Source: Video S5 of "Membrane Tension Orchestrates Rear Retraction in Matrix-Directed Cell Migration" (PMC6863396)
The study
The authors film cultured cancer cells moving through fibrillar matrix laid down by fibroblasts (cell-derived matrix, CDM), and study plasma membrane tension, caveolae and the cell rear during migration.

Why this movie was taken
Osmotic shock was used to change membrane tension acutely in a live cell. One A2780 human ovarian cancer cell in CDM expresses mCherry-caveolin-1, which marks caveolin-1, a major component of caveolae; it is shown in a red-hot colour scale (dark red dim, yellow to white bright). The same cell is filmed by spinning disc confocal for 10 min in isotonic medium, 10 min in hypo-osmotic medium (50% medium, 50% water), then 10 min back in isotonic medium, one image per minute. Each medium change took about 4 min. The printed clock is in minutes (m); it reads 0 m in the first frame and 10 m in the last, so it probably restarts in each phase (not stated). No scale is given.

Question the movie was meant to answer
Do the distribution and brightness of caveolin-1, and the movement of the cell, differ between the three phases, and if so where in the cell?

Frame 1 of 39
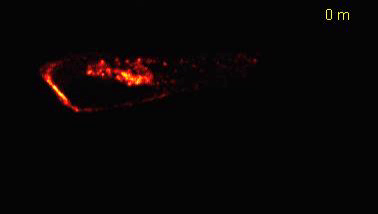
This A2780 cell is polarised in its matrix, with caveolin-1 concentrated in a band along one blunt end. That end is probably the rear, although a single frame cannot show direction of travel. Signal fades along the flanks, and the tapering opposite end, presumably the front, holds only sparse, dim puncta. A second pool of bright, clustered spots lies deeper in the cell and is probably Golgi and endosomal caveolin-1. The dark region between this pool and the rear is likely the nucleus, which excludes the marker.

Caveolin-1 and cavins build caveolae, small membrane pits that, in other cells, flatten when tension rises and so release spare membrane. They form more readily where tension is low, so the rear band could mean slack membrane there. mCherry marks the protein, however, and cannot by itself distinguish intact caveolae from flattened caveolin-1 or from membrane folded at the edge.

At 0 m the cell should be in isotonic medium, making this the baseline. Hypo-osmotic medium should drive water in, swell the cell and raise tension. If the rear pool depends on low tension, it should weaken then and recover after the return to isotonic medium; any link to rear retraction should appear in the cell's movement.

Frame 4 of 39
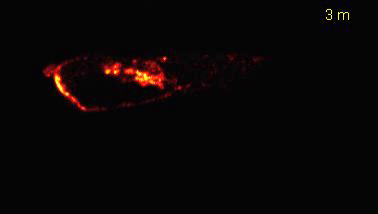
The cell is migrating toward its tapering end, which confirms that the caveolin-1-rich blunt end is the rear. Its rear edge barely moves in the first minute, then advances over the next two. The inner caveolin-1 pool and the dark, presumably nuclear, region move forward with it, so the cell body is translocating rather than only its edge being redrawn. The sparse puncta at the front are too dim to show whether the tip advances equally.

The rear band stays bright as it moves, so in this baseline caveolin-1 is maintained at, or continually resupplied to, a retracting edge. That fits low tension there, but tension is not measured. Actomyosin contraction probably pulls the rear in, although no marker here shows it.

At one rear corner, a caveolin-1-positive clump lags outside the advancing edge from 2 min. It is probably membrane still held by a matrix adhesion, or a retraction remnant. The band has also changed from straight to slightly bowed outward, perhaps as that corner releases.

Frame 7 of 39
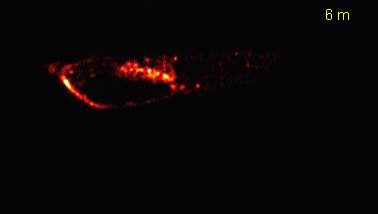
The cell keeps migrating during this isotonic baseline, and its rear retracts without losing caveolin-1. The rear edge moves little from 3 to 4 min, then advances more clearly to 6 min, with the inner caveolin-1 pool and the presumed nucleus following. The band is still brightest in the same half of the rear edge, so the marker is travelling with the retracting membrane or being replaced as fast as it is lost.

The lagging clump stays almost in place as the edge pulls away. It is broadly joined to the rear corner at 4 min, but by 6 min it is dimmer, with a dark gap between. This favours a retraction remnant anchored to matrix, although a thin tether could be dim or outside the optical section. Meanwhile the opposite rear corner rounds off, probably as local attachments yield to contraction.

A few puncta appear just inside the rear by 6 min. They could be internalised caveolin-1 carriers or folded surface membrane; their origin is not resolved.

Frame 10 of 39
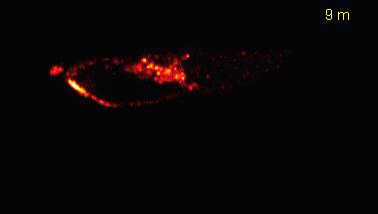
The cell is still migrating late in the isotonic baseline and its rear keeps its caveolin-1. The rear edge hardly moves from 6 to 7 min, then advances through 9 min. The inner pool moves further than the rear edge, and the faint frontal puncta also reach further forward. The front and cell body are therefore probably advancing slightly ahead of the rear, with retraction still to catch up.

Caveolin-1 in the rear band becomes more concentrated in a shorter stretch near the trailing corner, while the rest of the band is weaker. The marker may be gathering where membrane is slackest or most folded, but a small focal shift could contribute. The inner pool's bright clusters also rearrange, as expected of mobile endomembranes, with no visible exchange with the rear.

The trailing clump brightens from 8 min and creeps forward, so my earlier picture of a dimming, fixed remnant needs revising: it may still be tethered to the cell and recoiling, or refocusing.

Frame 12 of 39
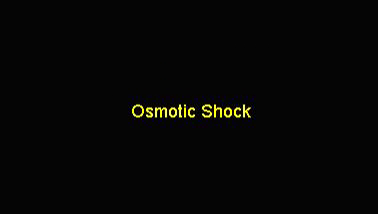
The cell ends its isotonic baseline still migrating, with caveolin-1 still concentrated at its rear. From 9 to 10 min the rear edge advances only slightly, while the inner caveolin-1 pool moves forward a little more and its clusters regroup. The brightest part of the rear band remains by the trailing corner, with a smaller bright patch at the opposite corner, so rear enrichment persists even as its fine distribution shifts. The trailing clump stays put but now points toward the cell, which fits a thin membrane tether under pull, though no continuous link is visible.

The current frame is a title card, so the cell's disappearance is not a response. It marks the switch to hypo-osmotic medium, which took about 4 min. Water entry, swelling and any caveolar flattening could begin during that unseen gap; in other cells, flattening occurs within minutes. The first hypo-osmotic image may therefore already show a partial response rather than its onset.

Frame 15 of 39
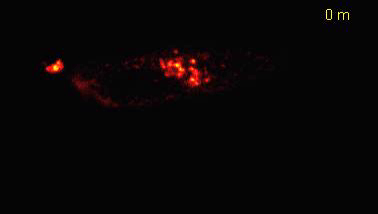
The cell has lost most of the caveolin-1 concentration at its rear by the first hypo-osmotic image: the bright baseline band is now a dim, diffuse border at roughly a fifth of its last isotonic brightness. The clock has restarted, so this 0 m follows the roughly 4 min medium change and shows a response already under way. Water entry has probably raised membrane tension, flattening caveolae and letting caveolin-1 spread; in other cells, 5 min of hypotonic medium disperses it (PMC5552771). Unfolding of a wrinkled edge, or uptake, could also thin the signal.

The inner pool dims by only about a quarter, so general bleaching cannot explain the loss. The trailing clump nearly doubles in brightness, suggesting that it is largely disconnected from the cell's plasma membrane, which weakens the tether idea. It may also mean that the optical section shifted toward the clump, so part of the rear's loss could be focus or tilt.

Across the unseen gap the trailing tip gained little ground, while the inner pool moved well forward and the frontal puncta gained none. Retraction and frontal advance therefore probably faltered as the shock arrived.

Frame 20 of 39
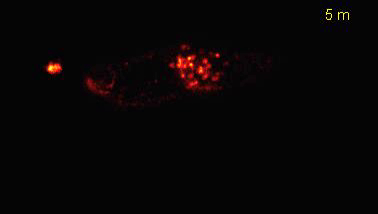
The cell keeps its rear caveolin-1 low in hypo-osmotic medium, yet the rear has not stopped moving. The trailing tip advances from 0 to 5 min at about its baseline pace, so tip retraction is possible with little caveolin-1 there, probably through remaining actomyosin contraction. The rest of the cell responds differently: the inner pool moves at less than half its baseline pace, and the frontal puncta show no gain. Swelling, or tension resisting protrusion, may hold back the front more than the rear.

The remaining rear signal gathers at the trailing corner, and by 5 min forms a narrower crescent, still far weaker than the isotonic band. Tension may be easing locally as the cell adjusts its volume, or membrane may be folding. A faint curved line just inside it, clear only at 5 min, could be a fold or vacuole edge.

The inner pool loosens from joined clusters into more separate, rounded spots, perhaps endomembranes swelling or dispersing in diluted cytoplasm. The isolated clump stays put and rounds up while the cell retreats, further favouring a detached remnant.

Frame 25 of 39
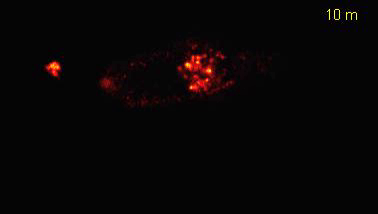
The cell keeps pulling its rear in during the second half of the hypo-osmotic phase, without rebuilding the caveolin-1 band. The trailing tip pauses from 6 to 7 min, then advances steadily to 10 min, and its pace over the phase matches the baseline. The inner pool moves forward less than half as far as the tip, and the dim frontal puncta show no clear gain beyond their position at the start of the phase, so the cell is shortening from behind rather than translocating as a whole. Low caveolin-1 therefore neither stops nor clearly slows tip retraction here; what falters is the advance of the cell body and front.

The rear crescent collapses by 6 min into a small, diffuse patch at the narrowed tip, with only sparse puncta along the flanks. This fits tension that is still too high for caveolae to reassemble widely, with the patch perhaps marking local slack or gathered membrane.

The curved line seen at 5 min is no longer distinct a minute later, so it offers little evidence of a lasting fold or vacuole. The inner spots regroup into tighter clusters, so their earlier loosening was not a lasting swelling response.

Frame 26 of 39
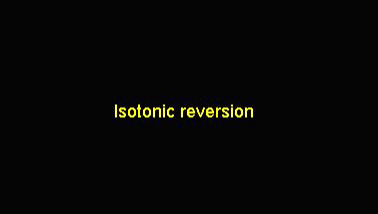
The cell ends its hypo-osmotic phase with caveolin-1 still low at the rear: at 10 m only a diffuse patch marks the narrowed trailing tip, while the inner pool and the detached clump remain bright. The current frame is a title card for the return to isotonic medium, so it shows no cellular response.

During the unseen medium change of about 4 min, water should leave the cell and membrane tension should fall. If the cell shed ions to limit its swelling, it could now shrink below its original volume, leaving the membrane slacker than at baseline. In other cells, flattened caveolae reassemble within minutes of such a return, so recovery may be partly complete in the next image.

Caveolin-1 returning to the rear edge would support reversible, tension-dependent loss over bleaching or permanent damage. Refolding of slack membrane could also brighten the edge, so recovery alone would not prove caveolar reassembly.

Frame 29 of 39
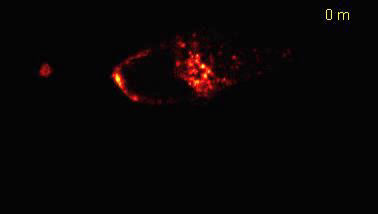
The cell has rebuilt caveolin-1 at its rear by the first image after the return to isotonic medium. A sharp crescent now wraps the trailing end, brightest at its tip and fading along both flanks, with a total signal close to that at the end of the baseline. Recovery came during the unseen medium change of about 4 min, so its onset and speed are unknown; in other cells caveolin-1 reclusters within 5 min of such a return (PMC5552771).

Such a quick return argues against bleaching or permanent damage as the cause of the earlier loss, and is probably too fast for new synthesis alone. As water leaves and tension falls, caveolin-1 already in the membrane probably regathers and caveolae reform. Refolded slack membrane could contribute. So could focus: the inner pool is also brighter, by about a third, while the clump has fallen to less than half. The rear's gain is several-fold, so focus alone is unlikely to explain it.

The front still has only sparse, dim puncta, so recovery is polarised. The inner pool shows no sign of emptying to supply the edge. The cell body is now broader and shorter behind the pool, because the rear advanced across the gap while the pool stayed in place.

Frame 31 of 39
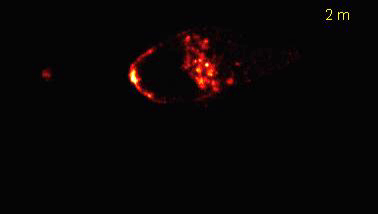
The cell is now retracting its rear faster than at any time in the baseline, and caveolin-1 goes on concentrating there. The trailing edge advances from 0 to 1 min and about twice as far from 1 to 2 min, averaging roughly three times the baseline pace. The brightest stretch at the tip intensifies and widens, so recovery was not complete at the first image after the return.

The rear outpaces the inner pool, shortening the presumably nuclear region between them and turning the pointed tail into a rounder, blunter end. Probably, lower tension lets caveolae gather and actomyosin pulls the rear in more effectively. The two may reinforce each other: in RPE1 cells, caveolae need ROCK activity to reassemble after hypo-osmotic shock, and loss of caveolin-1 lowers myosin light-chain phosphorylation (PMC11509677). Retraction itself may also slacken and compact the membrane. The order seen here cannot separate these.

The inner pool rises only slightly and the detached clump dims, so the gain is mainly local to the rear. Faint frontal puncta reach slightly further forward by 2 min, hinting that the front is also advancing.

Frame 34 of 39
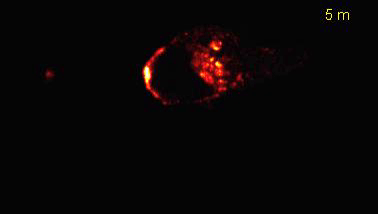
The cell is advancing at both ends, with its rear retracting in bursts and caveolin-1 still concentrated there. The trailing edge advances from 2 to 3 min, almost pauses to 4 min, then advances again to 5 min, still averaging nearly twice its baseline pace. The inner pool follows over a shorter distance and the faint frontal puncta creep forward, supporting the earlier hint of frontal advance. The rear still gains on both, so the cell goes on shortening and is markedly broader than in the baseline; this is a catching-up of the rear more than a simple return to the first pattern.

The brightest caveolin-1 stays at the trailing tip through both pause and advance. Its enrichment therefore outlasts single retraction steps and is probably not simply membrane bunching with each pull, although near-saturated display could hide small changes. The rear flattens between two shoulders, probably as contraction draws the tip in faster than the flanks.

Part of the inner pool gathers into a rounded, partly hollow structure, ring-like already at 3 min and brighter by 5 min, perhaps an enlarged endosome or clustered vesicles; no transfer to the rear is visible.

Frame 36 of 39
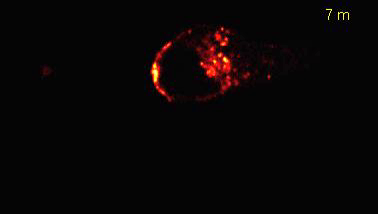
The cell keeps migrating as a unit in isotonic medium, still retracting its rear in bursts with caveolin-1 concentrated there. The trailing edge barely moves from 5 to 6 min, then advances clearly by 7 min. The inner caveolin-1 pool makes a similar small and then larger step, so the presumed nucleus between them keeps roughly its length. This contrasts with the hypo-osmotic phase, when the rear advanced with less movement of the cell body; traction at the front and contraction at the rear are probably better coordinated again. The dim frontal puncta also reach slightly further forward.

The rear peak loses its most intense core, yet the crescent remains continuous, so caveolin-1 may be spreading slightly along the edge; a focal shift or bleaching could also explain so modest a change.

The rounded, hollow structure breaks into separate spots by 7 min, making clustered vesicles likelier than the single enlarged endosome I suggested.

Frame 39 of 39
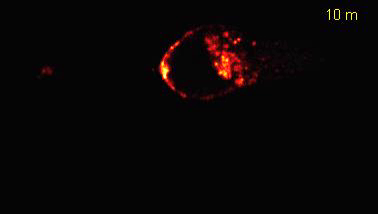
The cell ends its return to isotonic medium still migrating, with caveolin-1 concentrated at its rear. The rear edge advances by 8 min, nearly pauses to 9 min, then takes a larger step. The inner pool shifts forward with it and settles against the front of the presumed nucleus, while the frontal puncta gain little.

The caveolin-1 peak at the trailing tip thickens inward by 9 to 10 min as the flanks draw into a blunt point, but it does not brighten: its peak is lower than at 3 min and its total no greater. Contraction is probably gathering caveolae or folded membrane already at the tip rather than adding more; bleaching or focus could also lower the peak.

Across the movie, the rear caveolin-1 pool is lost in hypo-osmotic medium and restored afterwards, while the inner pool persists. This fits reversible, tension-sensitive enrichment. During the shock the trailing tip kept roughly its baseline pace, while the cell body slowed and the front stalled. After the return the rear moved nearly twice as fast, quickest when caveolin-1 was building up there. Caveolin-1 enrichment may therefore speed retraction but is not strictly required for it. This is one cell, without tension measurements, and the onset of both responses was unseen.

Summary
This polarised A2780 cell concentrates caveolin-1 at its rear, probably where membrane is slackest, and holds a second pool on inner membranes, probably Golgi and endosomes. In isotonic medium (first phase, 0–10 m) rear and front advance at similar rates, the inner pool moves faster, and the rear band persists. One caveolin-1-rich clump is left behind.

By the first hypo-osmotic image the rear band has fallen to a dim border, about a fifth as bright, and by 10 m only a diffuse patch remains at the narrowed tip. Water entry probably raised tension and flattened caveolae. The trailing tip still retracts at about its baseline pace, but the inner pool slows to less than half and the front makes no net gain, so the cell shortens from behind.

By the first image after the return, caveolin-1 again lines the rear as a crescent. It intensifies to 3 m, then fades modestly but persists to 10 m. The rear retracts at nearly twice its baseline pace, fastest in the first minutes, and the front advances again. Contraction probably pulls the rear in, and caveolin-1 may aid it, but contraction, tension and caveolar structure were not visualised.

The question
Caveolin-1 does differ between phases, mainly at the rear: bright in isotonic medium (frames 1–11), dim and diffuse in hypo-osmotic medium (15–25), bright again afterwards (29–39). The front stays sparse. The inner pool dims by about a quarter and recovers, far less than the rear changes, so the effect is mainly local and reversible. The movie answers this part clearly for one cell.

Movement differs too, but not as a simple stop and restart. Tip retraction continues at the baseline pace in hypo-osmotic medium and nearly doubles afterwards; cell-body and frontal advance are what slow during the shock. No scale is given and both medium changes are unseen. The movie cannot show whether caveolin-1 drives retraction, or fully separate caveolar flattening from unfolding or focus changes.

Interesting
1. The presumed nuclear region shortens by about a third between hypo-osmotic 10 m and 5 m after the return, then holds its length, while the cell body broadens. Rear contraction may push or compress the nucleus. I am fairly sure of the shape change, unsure of the cause. Test: image a nuclear label and myosin in 3D, with and without myosin inhibition.

2. The inner pool starts alongside the presumed nucleus and ends as a cap in front of it. It already outruns the rear during the isotonic baseline and is largely in front by the first hypo-osmotic image, so the shock did not start this. Endomembranes may reposition during migration. Moderate confidence; rotation could mimic it. Test: Golgi, endosome and centrosome markers, with unshocked controls.

3. The left-behind clump nearly doubles in brightness in hypo-osmotic medium, then dims after the return, opposite to the rear. It may be a shed remnant, insulated from cell tension. Separation is likely, but the brightness changes could be focus shifts at each medium change, which would also touch the rear readings. Test: a membrane dye in z-stacks, and photobleaching to detect exchange with the cell.

